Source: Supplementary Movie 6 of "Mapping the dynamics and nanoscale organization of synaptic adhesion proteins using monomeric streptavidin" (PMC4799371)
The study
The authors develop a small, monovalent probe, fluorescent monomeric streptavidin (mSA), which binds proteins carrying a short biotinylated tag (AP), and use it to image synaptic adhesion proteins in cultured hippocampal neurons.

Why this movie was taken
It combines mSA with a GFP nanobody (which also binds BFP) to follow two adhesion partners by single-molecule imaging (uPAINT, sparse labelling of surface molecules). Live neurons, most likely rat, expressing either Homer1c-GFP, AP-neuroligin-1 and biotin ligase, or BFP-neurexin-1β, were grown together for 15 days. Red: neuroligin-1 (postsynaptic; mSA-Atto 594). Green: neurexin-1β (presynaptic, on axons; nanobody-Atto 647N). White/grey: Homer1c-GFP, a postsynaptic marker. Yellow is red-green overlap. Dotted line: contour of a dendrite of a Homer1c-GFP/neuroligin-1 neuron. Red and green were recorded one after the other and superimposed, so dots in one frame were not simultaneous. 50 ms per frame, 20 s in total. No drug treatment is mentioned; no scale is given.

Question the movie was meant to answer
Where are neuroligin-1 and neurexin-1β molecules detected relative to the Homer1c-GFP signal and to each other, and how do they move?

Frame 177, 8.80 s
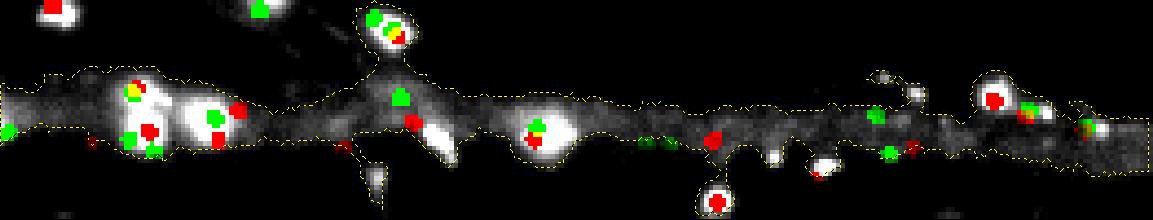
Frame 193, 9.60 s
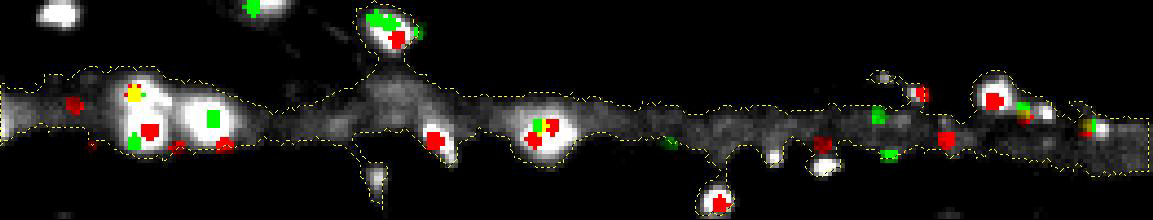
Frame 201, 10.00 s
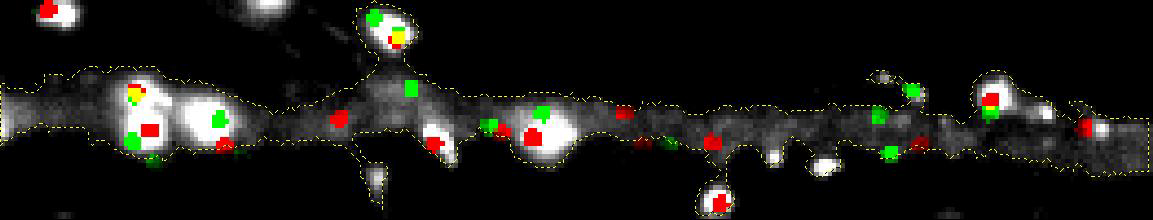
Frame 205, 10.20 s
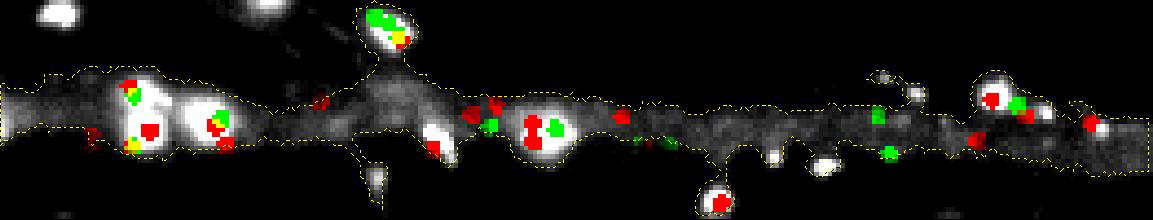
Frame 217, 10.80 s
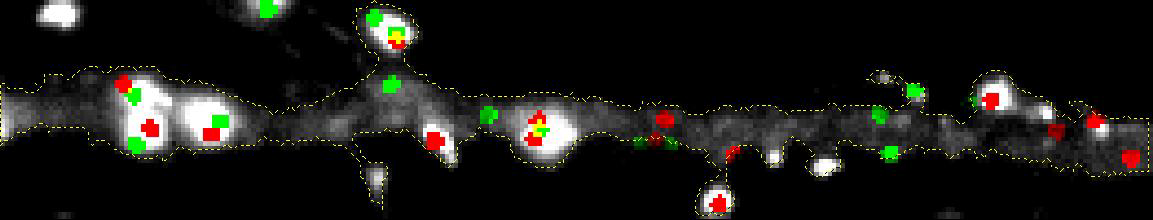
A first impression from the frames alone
A neuroligin-1 holding site appears partway through the movie at a spine base. Seen: before about 8.8 s neuroligin-1 only passes this base. From 8.80 s it recurs at almost the same point (8.80, 9.10, 10.00, 10.25, 11.30 s). It is there in most sampled frames from 12.55 s to the end, with gaps such as 15.40 s. The spine head keeps its own neuroligin-1 throughout. The summary dates this hold from 15.90 s, but it starts about 7 s earlier and becomes steadier with time. No neurexin-1β settles there in the sampled frames. Inference: the site may be a perisynaptic trap that does not need much Homer1c, such as an endocytic zone at the spine base, a neck barrier, or a nascent or inhibitory contact. One well-labelled immobile molecule, or probe stuck to the glass, would look similar.

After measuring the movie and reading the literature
A flickering neuroligin spot settles at spine base
In one dendrite, a spot of labelled neuroligin-1 appears almost nine seconds into the film beside one spine neck, flickers, then becomes nearly continuous; whether this is a real holding site or one or two barely moving, blinking molecules cannot be told from the film.

The decisive tests are missing: raw intensities, an acid wash or quencher, a clathrin or gephyrin marker, and a second dendrite. Supplementary Movie 2 is the same red recording. This is therefore one site in one cell.

What is seen is clear. Beside the neck of the lower round spine, neuroligin-1 is detected in 0 of 176 frames, first appears at 8.80 s, and is then present in 152 of 225 frames, rising from 12% to 90% occupancy. The kymograph shows isolated flashes merging into a nearly solid line. The spine head stays labelled in 396 of 401 frames, and no neurexin-1β spot is centred on the site.

Two details of the first reading change. The early dots at the base are mostly flashes on the opposite side of the neck, 24 px away. And Homer1c at the site is ordinary for nearby shaft.

The cause is untested. A trap fed from the visible shaft should show molecules arriving. With the opposite-flank spot excluded, only 4 of 29 onsets follow a molecule within 45 px, against 16.4% by chance, and departures show no excess either. A cruder count, 7 of 30 against 14%, leaned towards arrival but not significantly. The first five detections are isolated frames, and similar short gaps occur at other spots. I therefore favour one or two nearly immobile molecules, newly labelled and flickering, at about 55%.

One result speaks against that. Of 22 recurrent red sites, 3 start late, but only this one rises gradually from flicker to near-continuous presence; simple blinking does not predict that. The spot also moves by about one native pixel while steady spots do not, so a second molecule may have replaced the first, and 3 of 5 onsets in frames 210-231 follow a nearby molecule. A trap, or a patch of membrane coming into focus, remains possible.

The display adds limits: spots are nearly saturated, and their brightness follows the Homer1c-GFP background, which dims any probe stuck off the cell. Published controls show little labelling without tag or ligase.

The paper plots slow neuroligin-1 outside synapses, and its summed maps show compact shaft spots away from bright Homer1c, but not this site or its timing. A later study reports a 20% immobile fraction and offers endocytosis, cytoskeletal links or non-specific binding as causes. What is left as new is the time course of a single spot.

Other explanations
1. Real local trap (endocytic zone, neck barrier, nascent or inhibitory contact), about 20%. For: unique rise (1 of 22 sites); small area; a mobile molecule nearby at frames 208-230. Against: no excess of arrivals or departures; no labelled neurexin-1β at the site, though unlabelled neurexin is invisible; no marker; one site.
2. Non-specific probe on membrane or glass, about 15%. For: immobile, mid-movie onset. Against: labelling is very low on untagged HA-Nlg1 neurons and without BirA (Supp. Fig. 2); the site moves about 1 native pixel when steady spots do not. Not testable in the movie: red brightness follows the Homer1c-GFP background (median 249 on bright pixels, 47 on black), so off-cell spots are dimmed.
3. Focus, drift or threshold change, about 8%. Against a global one: flicker does not correlate with six other sites (all |r| < 0.06), and steady spots show no common drift. A local change (this membrane moving into focus) is not excluded and would explain the rise.
4. One molecule hopping between the two flanks of the neck, about 2%. Against: 3 joint frames, no exclusion (Fisher p = 0.52).

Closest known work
PMC9083120 (opened, passages; nearest): AP-NLGN1 by uPAINT. Same: reports a 20% immobile fraction that may reflect endocytosis during live labelling, cytoskeletal links or non-specific probe, and mentions membrane heterogeneities that can confine NLGN1 outside synapses. Differs: STAR635P dye, population data. Left as new: only the position and time course of this single spot.
PMC4799371 (source, opened): same recording; slow extrasynaptic Nlg1 as a population, not this site or its timing.
PMC9084894 (opened, passages): NLGN1 confinement depends on MDGA2; the transient peri-synaptic clusters described are of MDGAs.
PMC8813055 (opened, passages): clathrin structures are dense in the shaft, whereas the spine endocytic zone lies next to the PSD. A shaft structure is possible; the spine endocytic zone fits poorly about 2 um from the head (assumed scale).
PMC4739495 (opened, passages): synaptopodin and diffusion in spine necks; synaptopodin at only about 3% of spine bases. No neuroligin result in the passages seen.

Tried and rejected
- Supplementary Movie 2 as a repeat: same recording.
- Bleaching steps or brightness: not possible; spots are near-saturated and of similar size, and brightness follows the GFP background.
- Shared flicker from focus or threshold: no correlation with six sites.
- Exchange between the two flanks of the neck: no exclusion.
- Capture or release of nearby mobile molecules: no excess at 30, 45 or 60 px; the cruder count of 7 of 30 was above chance but not significant.
- My earlier suggestion that late onset with flicker is common: narrowed. Late onset is 3 of 22 sites, late onset with a gradual rise 1 of 22.
- A first green test gave 30 frames in a box, traced to outline edge pixels.
- Movies 1 and 3-5 not opened: COS cells or slice images by their captions, unsuitable as tests.

